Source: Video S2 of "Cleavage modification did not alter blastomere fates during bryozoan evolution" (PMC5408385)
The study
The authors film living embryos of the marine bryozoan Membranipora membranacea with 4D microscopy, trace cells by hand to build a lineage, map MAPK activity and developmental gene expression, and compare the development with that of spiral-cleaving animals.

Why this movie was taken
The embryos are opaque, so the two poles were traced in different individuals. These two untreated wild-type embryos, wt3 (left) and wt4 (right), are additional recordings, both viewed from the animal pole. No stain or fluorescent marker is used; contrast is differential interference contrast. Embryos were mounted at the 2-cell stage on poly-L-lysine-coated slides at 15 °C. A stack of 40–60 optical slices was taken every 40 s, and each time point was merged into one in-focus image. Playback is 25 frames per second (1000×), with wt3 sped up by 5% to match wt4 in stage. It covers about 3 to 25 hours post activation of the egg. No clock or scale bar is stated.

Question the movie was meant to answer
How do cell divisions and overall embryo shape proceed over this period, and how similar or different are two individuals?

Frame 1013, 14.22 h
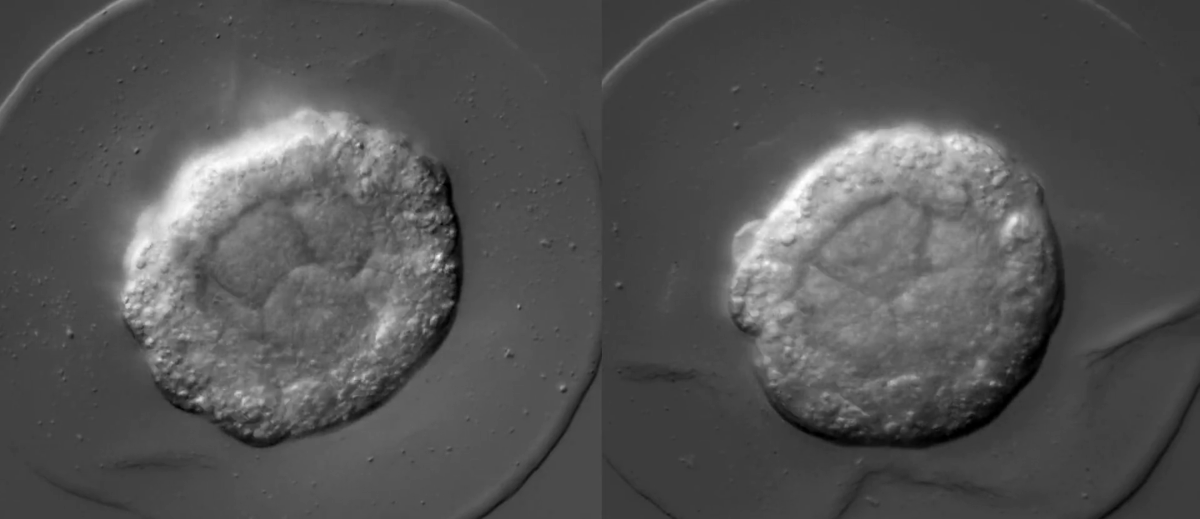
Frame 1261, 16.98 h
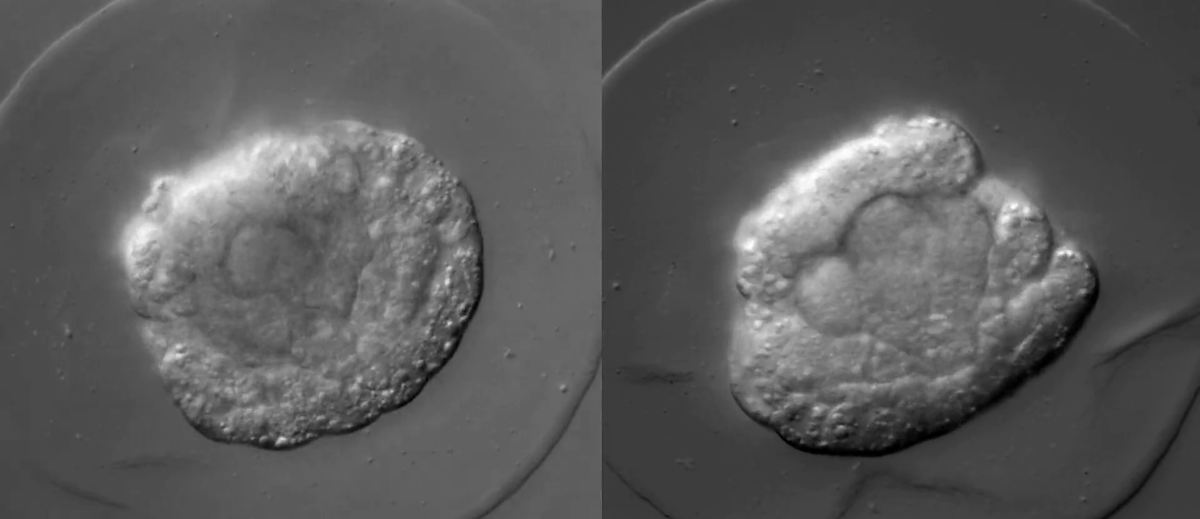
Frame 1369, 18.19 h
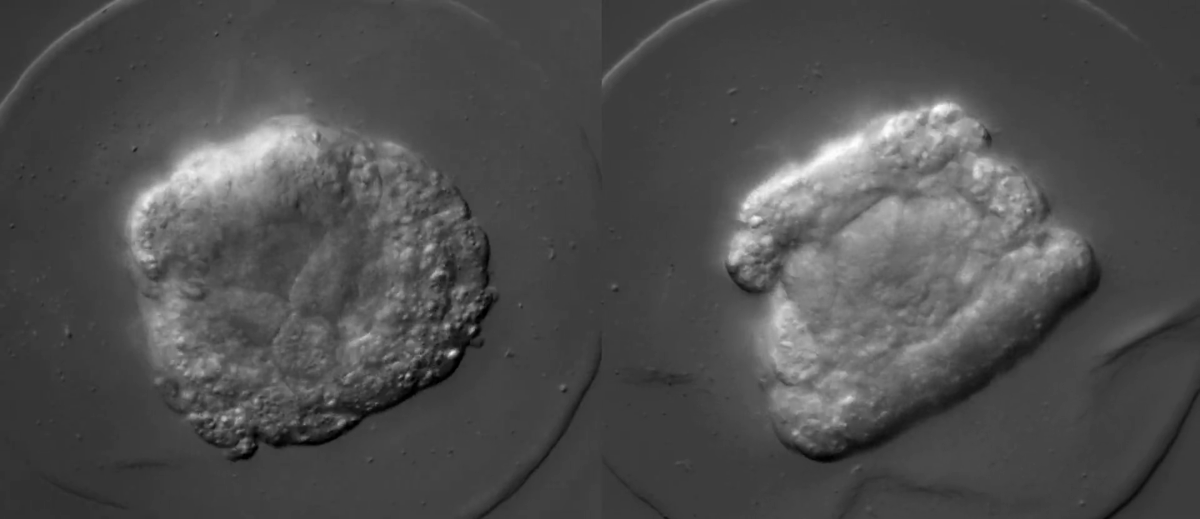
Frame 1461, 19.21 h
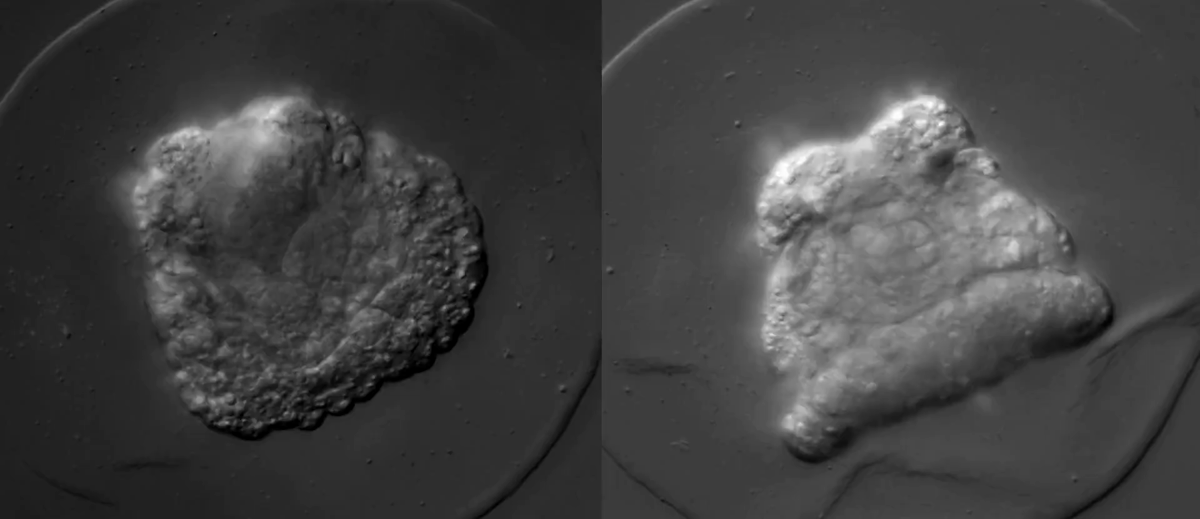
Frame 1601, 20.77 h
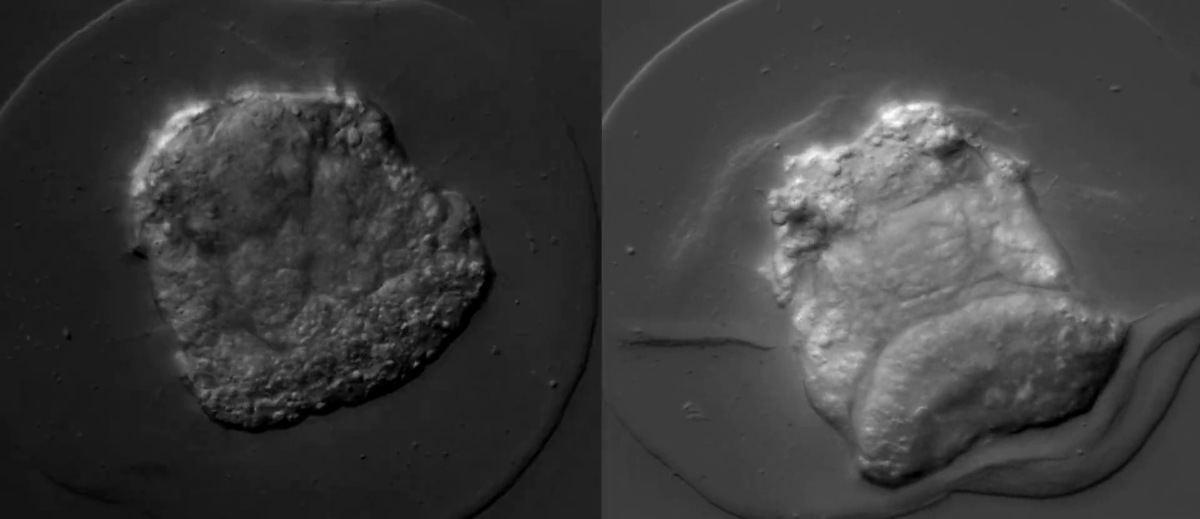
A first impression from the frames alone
The later body axis runs obliquely across the early cleavage cross, with the cap on the side of the late-dividing quadrant in wt3. Seen: the first two cleavage planes run along the two orthogonal axes of the view in both embryos, and a roughly upright cross of animal cells is still readable in wt4 at 12.42-14.31 h, so there is little rotation up to then. wt4's two long collar ridges (16.5-18.2 h) then form across the diagonal of that cross. By 24.2-24.55 h both bodies are elongated along a similar diagonal, with the cap on the same side. In wt3 that side is the one that swells at 11.6-11.8 h, where the earlier notes place a late D-quadrant division; in both embryos it also holds the sharply outlined animal cell at 14.22 h. Inference: a D-to-B-like diagonal may become the folding and elongation axis, so a biradial grid would hand over to an oblique bilateral one at about 14-17 h. Caveats: late turning (wt4 at 22.7-22.9 h), tipping of the animal-vegetal axis into view, and unknown rotation of the panels by the authors.

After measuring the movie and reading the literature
Bryozoan body axis lies diagonal to early cleavages
In all four filmed bryozoan embryos the late body lies oblique to the first two cell divisions; the source paper already draws the front-back axis on this diagonal, and the late stretching seen in the movie is best read as the animal-vegetal axis lying in view.

The four-cell bryozoan embryo is a square of equal blastomeres. How is the larval front-back axis laid across it? The first reader saw the later body run diagonally across the early cleavage cross. Three things stay untested or came out against parts of this: no opened movie places wt4's D quadrant, tilt cannot be measured in focus-merged images, and my test for tipping towards D was negative.

The observation stands. Late bodies are oblique in four of four wild-type embryos: 131-135° in wt3, 134-142° in wt4, 111-120° in wt1 and 132-141° in wt2, against near-horizontal 16-cell rows. wt1 lies only 21-30° from the first cleavage plane, so 'diagonal' is approximate. The ridge pair across the diagonal is clear in wt4 in five of six frames, weaker in wt1 and unclear in wt3.

Rotation is the obvious trap. A calibrated flow fit gave 5-12° of clockwise drift by 14 h, and later up to 31° in wt3. It shifts late angles without making the diagonal: in wt1 the authors' tracked clones put D-to-B between -40 and -55° in 10 of 10 frames from four cells to frame 1585, drifting to -70 to -77° when few cells remain. wt3 starts at -41°, and its late-dividing D cell lies at the upper-left bulge. Because quadrants were named from fate, this maps the axis but does not show when it is set.

The second step, that D-B becomes the elongation axis, is probably wrong. The text describes animal-vegetal extension, and Figure 2f-g shows apical organ and corona at the ends, matching cap and collar. Why that axis lies along D-B in these views is untested. B clones' visible share rose while D's fell to frame 1461, but D recovered by frame 1605, and the clones' meeting point moved only between -0.17 and +0.12 radii without trend. Growth of the B clone or uneven tracking may explain the shares.

The main point is not new. Figure 3 draws the axis from D to B, Figure 4 marks it on an embryo, Figure S3 plots the D delay in wt1, wt3 and wt4, and Figure S8 sets the four embryos side by side. A 2016 paper relates opposing four-cell blastomeres to the larval body in 11 embryos. What remains is a set of angles and an unproven question about how late embryos lie under the coverslip.

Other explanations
1) Whole-embryo rotation makes the oblique angle. For: up to -31° in wt3, and about -20° in wt1 by frame 1737. Against: wt1's tracked D-B line is already oblique at four cells. Rotation probably explains part of the late spread between embryos. About 4% as main cause of the diagonal.
2) The D-B axis itself elongates, as the first reader proposed. For: late silhouettes lie near D-B, and the tipping test was negative up to 19.2 h, so it does not help the alternative. Against: text and Fig. 2f-g show animal-vegetal extension. About 10%.
3) Panel rotation by the authors. The angle between cleavage cross and body does not depend on it. DIC bright side is at 120-140° in wt1, wt3, wt4, about -163° in wt2, and reversed in clean early frames of Video S3. About 2%; but the shared upper-left direction could be mounting, camera or display choice.
4) Growth of B-lineage ectoderm exposes the frontal face. Consistent with; not separable from tilt here. About 40% as a contributor.

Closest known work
- Nearest: PMC5408385 (source, opened). Same embryos; states and draws the D-B front-back axis. Left over: angles over time and the in-plane direction of the late body.
- PMC5104510 (opened). Same species and imaging; opposing four-cell blastomeres related to the larval body in 11 embryos, the posterior cell's sister being right in 9 and left in 2. Main point with a larger sample; no angles in the passages read.
- PMC6805352 (opened). Spiral-to-bilateral transition in annelid head clones; related theme only.

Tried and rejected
- Claim that the animal pole tips towards D in 3 of 3 embryos: narrowed to 2 with D known; the clone meeting-point test was negative.
- Clone area shares as evidence of tilt: weak, because of uneven tracking and the return of D to 0.23.
- Fine-step flow over the whole movie timed out; coarser steps used from frame 517.
- Ellipse angle at 9-17 h: aspect below about 1.15, close to noise.
- Video S3 D-B angles after four cells: one cell per quadrant in an oblong embryo, -15 to -30°, not used.
- A laboratory-frame bias of D's side: cannot be tested with these embryos.

